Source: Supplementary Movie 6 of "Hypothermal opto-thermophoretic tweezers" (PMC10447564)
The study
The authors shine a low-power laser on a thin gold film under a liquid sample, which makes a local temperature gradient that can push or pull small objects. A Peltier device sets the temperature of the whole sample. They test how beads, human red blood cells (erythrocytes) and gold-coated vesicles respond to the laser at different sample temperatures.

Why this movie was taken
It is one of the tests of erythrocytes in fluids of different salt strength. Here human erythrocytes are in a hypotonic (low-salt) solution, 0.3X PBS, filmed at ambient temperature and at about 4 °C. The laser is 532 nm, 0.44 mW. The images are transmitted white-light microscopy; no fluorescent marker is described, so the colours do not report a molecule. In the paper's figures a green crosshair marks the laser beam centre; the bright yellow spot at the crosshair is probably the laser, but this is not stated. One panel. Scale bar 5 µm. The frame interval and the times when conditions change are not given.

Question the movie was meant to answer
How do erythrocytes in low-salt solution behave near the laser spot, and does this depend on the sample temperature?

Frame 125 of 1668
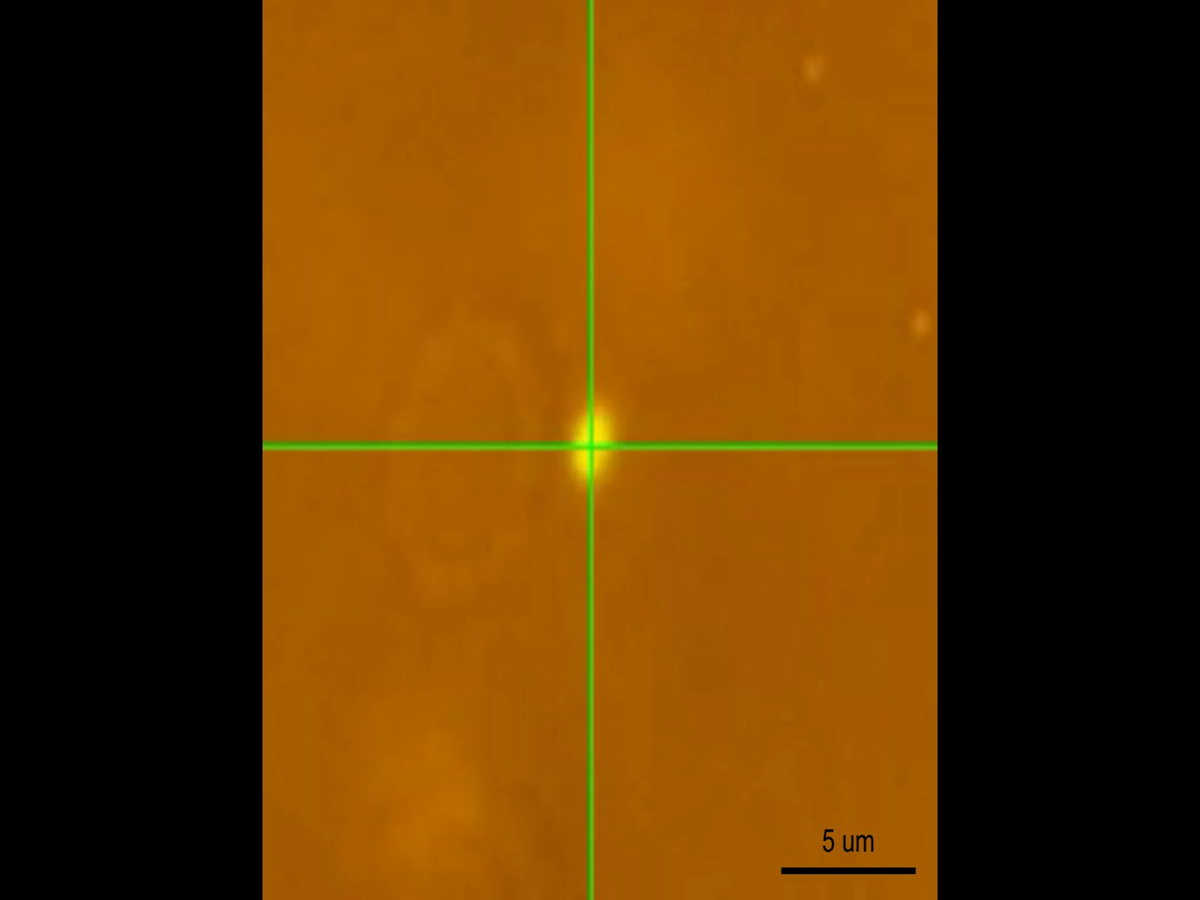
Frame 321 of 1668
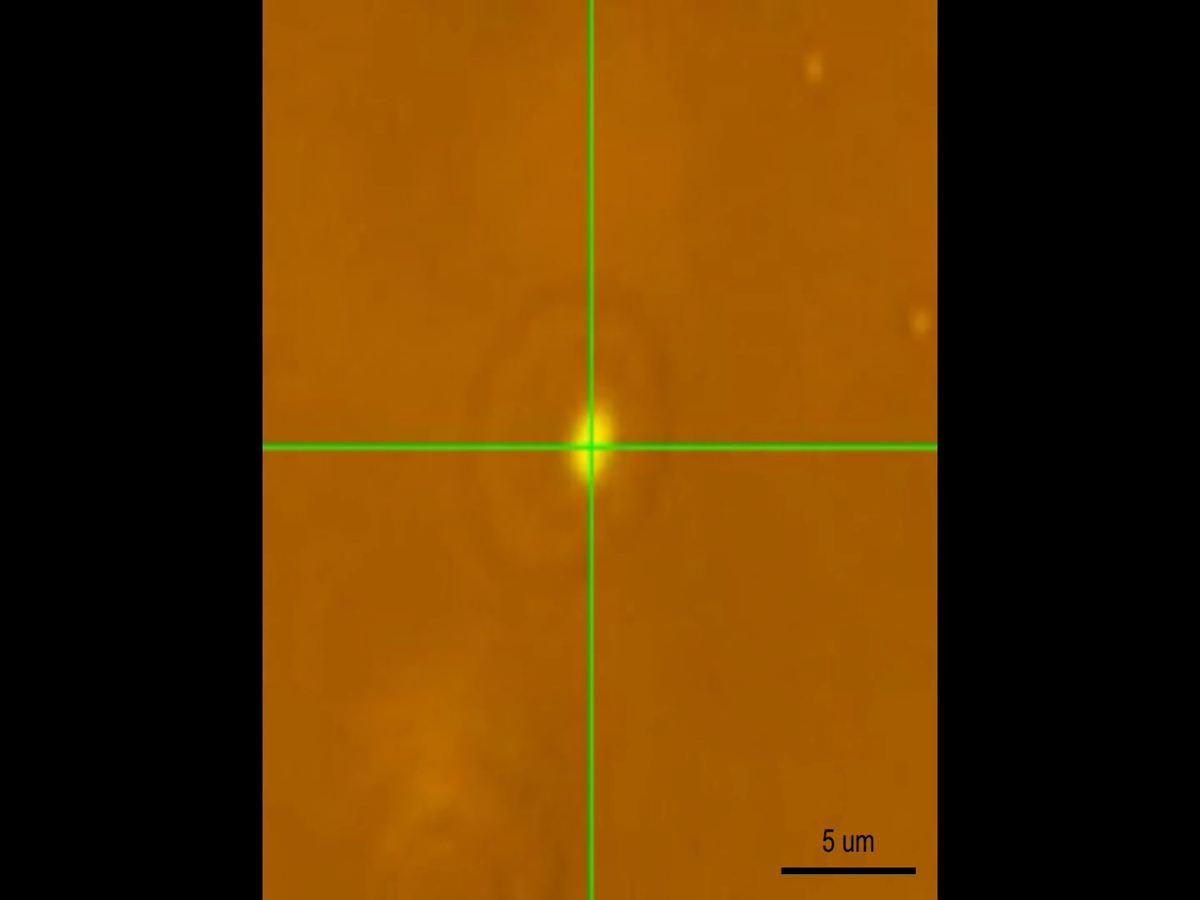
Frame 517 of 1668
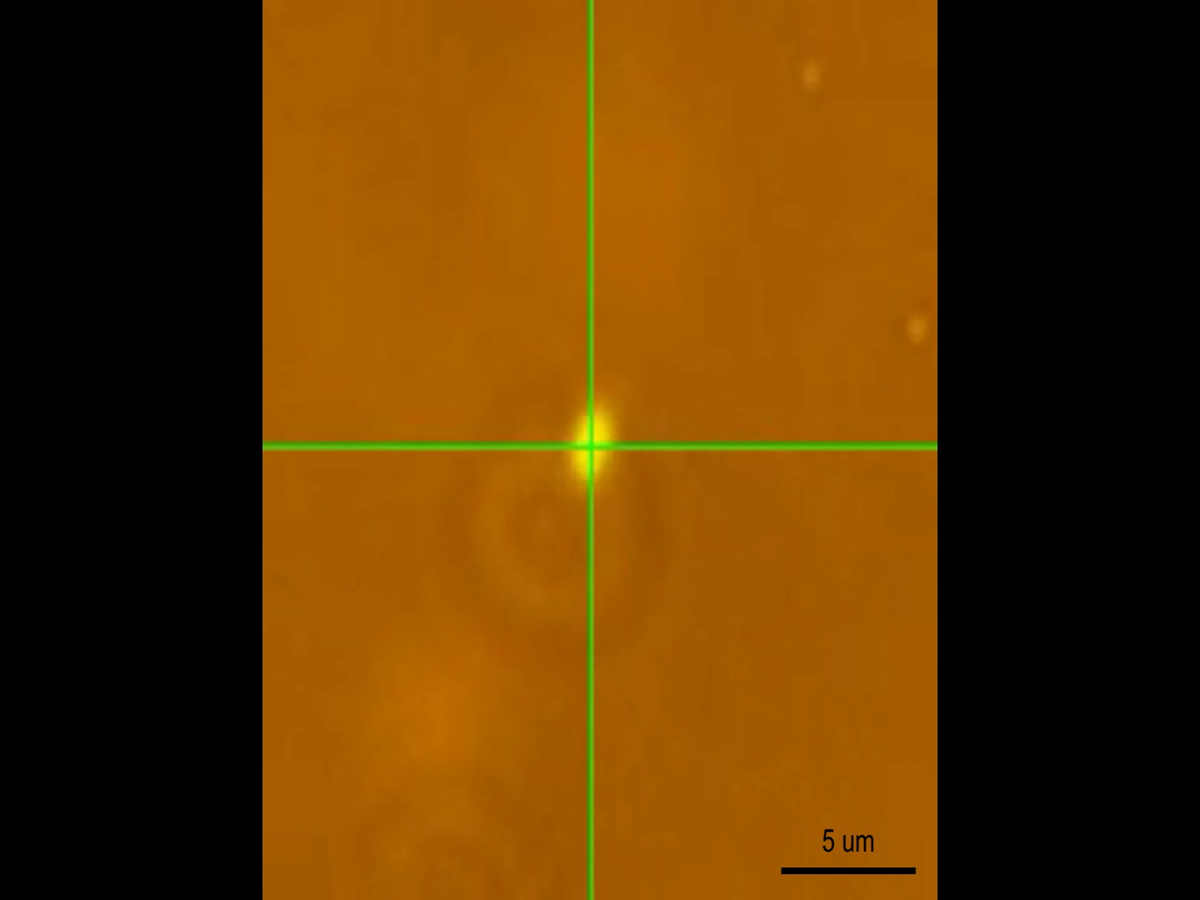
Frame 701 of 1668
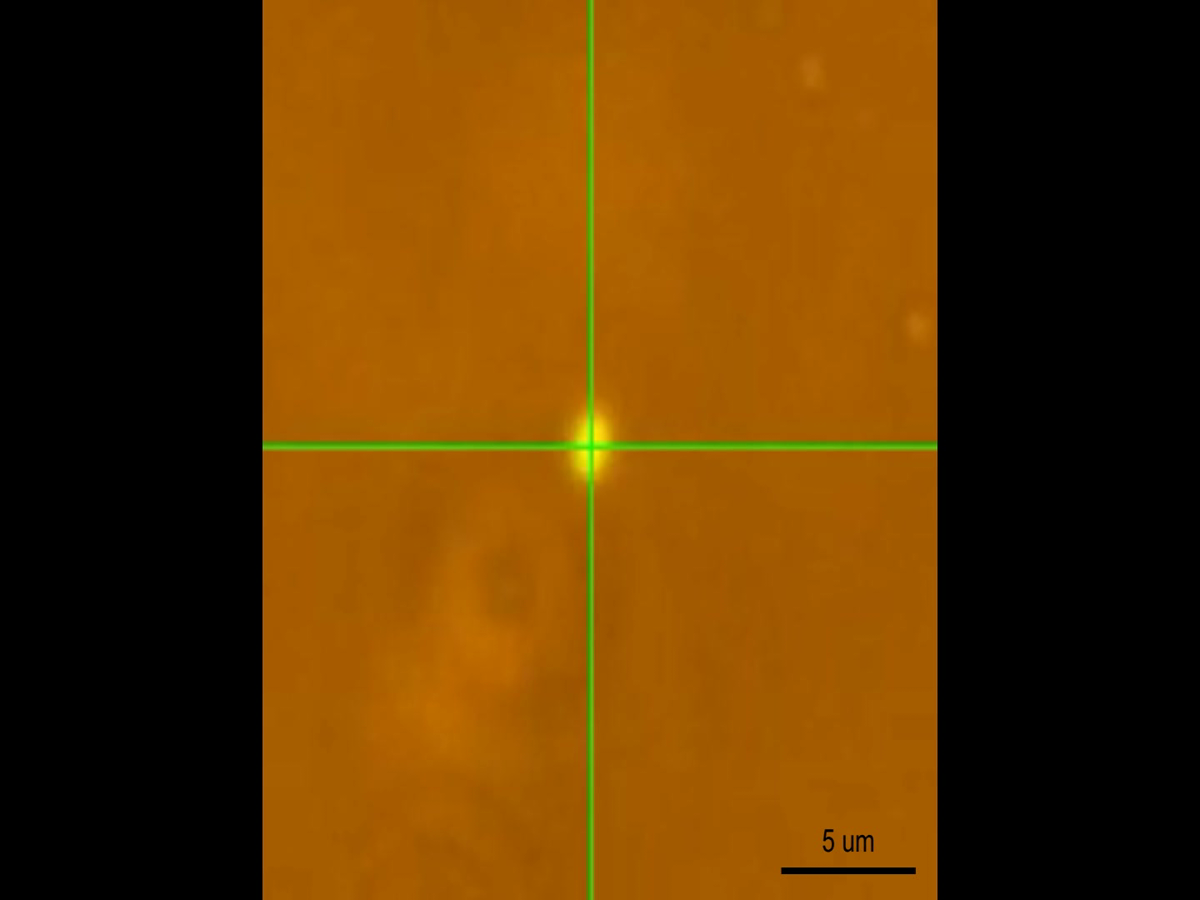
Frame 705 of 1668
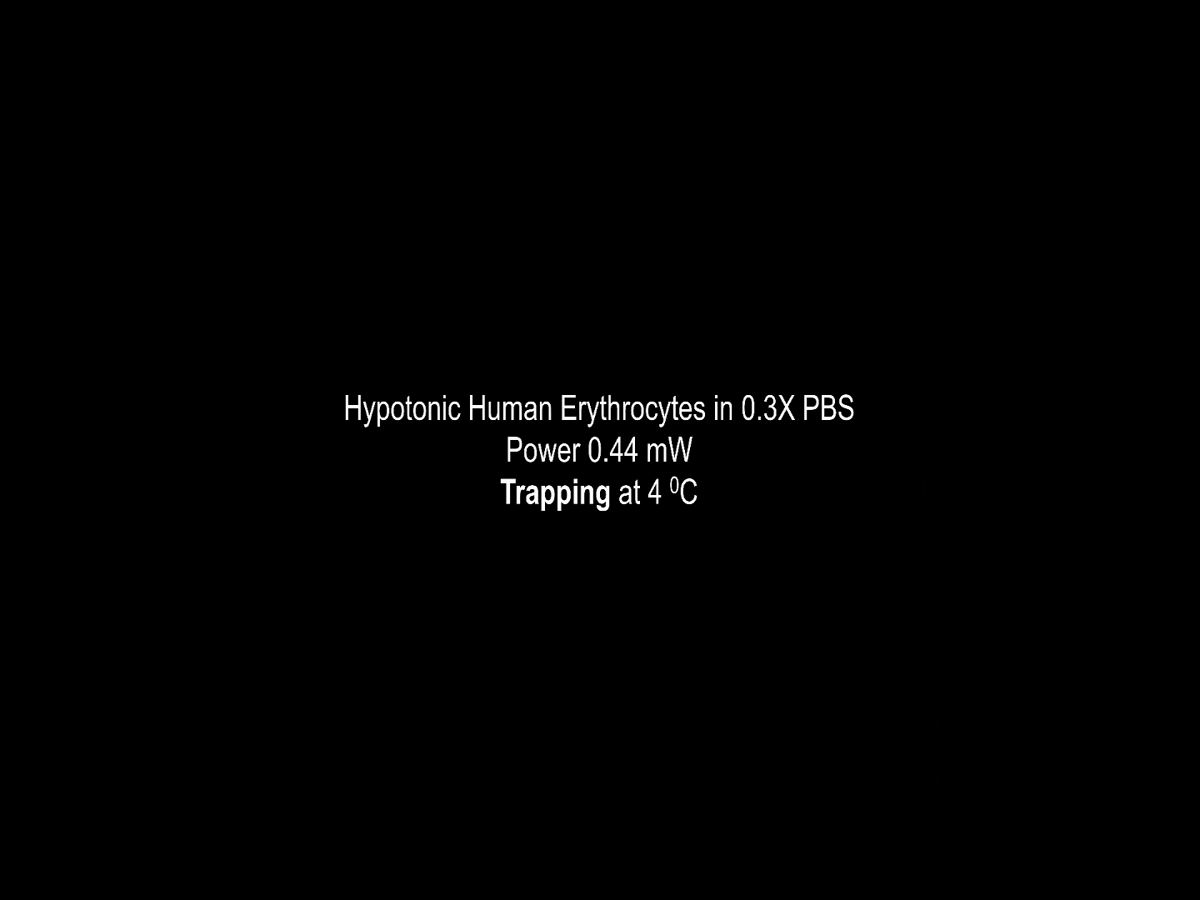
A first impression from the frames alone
The cell in the 'repulsion' section first comes in and dwells over the heat. The membrane slides 4–5 µm to the spot and stays within about 1 µm of it from about frame 220 to 391, then its rings broaden and it leaves. Repulsion alone does not predict this. Inference: sideways inflow along the gold may hold the cell against an upward push, giving a short-lived hold that ends once the cell rises above the inflow layer. The background gives only a repulsion–trapping contrast, but here the conditions may differ mainly in vertical stability. An accidental pause by diffusion is possible with one cell.

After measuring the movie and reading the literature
"Repelled" red cell first moves onto the laser
In the only 27 °C clip of a red blood cell in low-salt solution, which is labelled "repulsion", the cell first travels about 4 µm to the laser spot, stays over it for about 6 seconds, and then changes focus and moves away; why it does so is untested.

What cannot be shown comes first. I found no laser-off erythrocyte control, flow tracer or height calibration in the movies opened, and there is one cell at each temperature. The cause of the motion is therefore untested.

What is seen is clear. In the section labelled "repulsion", 1 of 1 hypotonic cell at 27 °C starts 4.6 µm from the laser, is within 1.0 µm by frame 214, stays within 1.2 µm until about 430, and ends 4.9 µm away at frame 700, after correction for a 1.35-fold vertical stretch. At about 30 ms per frame the approach takes about 3 s and the stay about 6.5 s. Substrate specks hold still in that period, so the stage did not carry the cell. Speck sharpness is steady until about 620, so the ring growth from 430 to 600 reflects the cell's own height; upward is inferred.

Several measurements limit the reading. The specks jump 0.2 µm just as the cell begins to leave. Ring growth and exit start together, so "rises out of an inflow layer, then leaves" is not resolved. The cell creeps 1.5 µm during the stay, and diffusion alone would allow about that much, so the dwell does not prove a hold. Another out-of-focus object also ends nearer the laser. The stronger evidence is the run itself: 4 µm is far beyond diffusion in that time, and it slows at the spot.

At 4 °C, 1 of 1 cell comes in about twice as slowly and stays. This is compatible with a similar lateral drive in more viscous water and a difference in vertical stability, but one pair of cells cannot establish it.

In the other movies, 2 of 5 show both phases by eye: silica beads and a hypertonic cell. My tracking did not confirm either; silica showed no net inward motion at 1–4 µm, with a detector that misclassified beads. The polystyrene bead's approach in Movie 1 does not count, because Fig. 1c marks the laser off at its start.

The paper prints only a before and an after frame and calls the cell repelled. Its schematic includes the upward force but draws the lateral one outward.

The nearest known work, PMC5386207, describes lateral gathering and axial expulsion on gold nano-islands; related traps and levitated red cells are published. What remains new is one cell whose "repulsion" contains an inward phase. Inflow plus lifting is my preferred reading at about even odds; optical force or local drift remain live.

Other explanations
(1) Optical gradient pull with optical scattering push: about 25%. FOR: estimated drag (0.1–0.2 pN) is comparable with plausible optical force at 0.44 mW; the cell speeds up as its edge reaches the beam; SI Fig. 3 legend attributes PS-COOH repulsion to optical force. AGAINST: the 4 °C cell starts moving at 7.6 µm, beyond beam contact, though that slow motion could be drift.
(2) Local fluid drift carried the cell to the spot and the dwell is slow diffusion: about 20%. FOR: free diffusion over 6 s is about 1.2 µm, so the dwell proves no hold; the lower-left object also moved over the section. AGAINST: the cell stops at the laser; during the approach that object did not share the 4 µm x-motion, but it is at another height and about 11 µm away.
(3) Heating or partial lysis changes the cell: about 5%. The isotonic cell at 0.67 mW fades on rupture; this cell gains ring contrast.
(4) Stage or focus operation: rejected for approach and dwell; not excluded as the trigger of exit.

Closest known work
Nearest: PMC5386207 (passages opened; gold nano-islands, PS beads, E. coli): lateral motion draws objects to the hot zone, axial flow pushes them out, and trapping needs a force that beats the axial push. Left as new here: one hypotonic red cell that shows an inward phase in a clip reported as repulsion; no new mechanism.
PMC7615027 (passages opened; hydro-thermophoretic trap): flow carries the particle to the hotspot and thermophoresis pushes it away. Differs: stable trap, two hotspots.
PMC8813924 (passages opened): thermo-osmotic flow at heated gold; PS driven to the cold in plain solution, to the film with surfactant. Nano-objects.
PMC6953016 (passages opened): horizontal flow gathers and vertical flow levitates red cells, at 47 mW, about 100 times the power.
PMC7644619 (abstract only): thermophoresis plus convection on beads and Jurkat cells.

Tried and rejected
First ring tracker locked onto the laser halo; replaced.
SiO2 radial analysis: the in-plane/lifted classification failed (in-plane beads' bright rings counted as lifted). As printed, pooled detections moved inward at 4–8 µm (64–85%) but not at 1–4 µm (43–47%), with a mean drift of about 0.55 µm/s beyond 6 µm that I could not separate from flow or stage motion. It neither confirms nor excludes inward drive.
Movie 7 hypertonic, 27 °C: centroid stalled at 3–4 µm and never reached the laser; pulled by neighbours, so unreliable, but it does not support arrival; arrival rests on the eye and on Fig. 3g. Movie 5 isotonic: centroid started off the cell, then fell to about 1 µm; not used.
Movie 1: laser marked off at 0 s in Fig. 1c, so its approach is not evidence.
Stage motion rejected for the 27 °C section only; specks were not tracked at 4 °C or in the other movies.

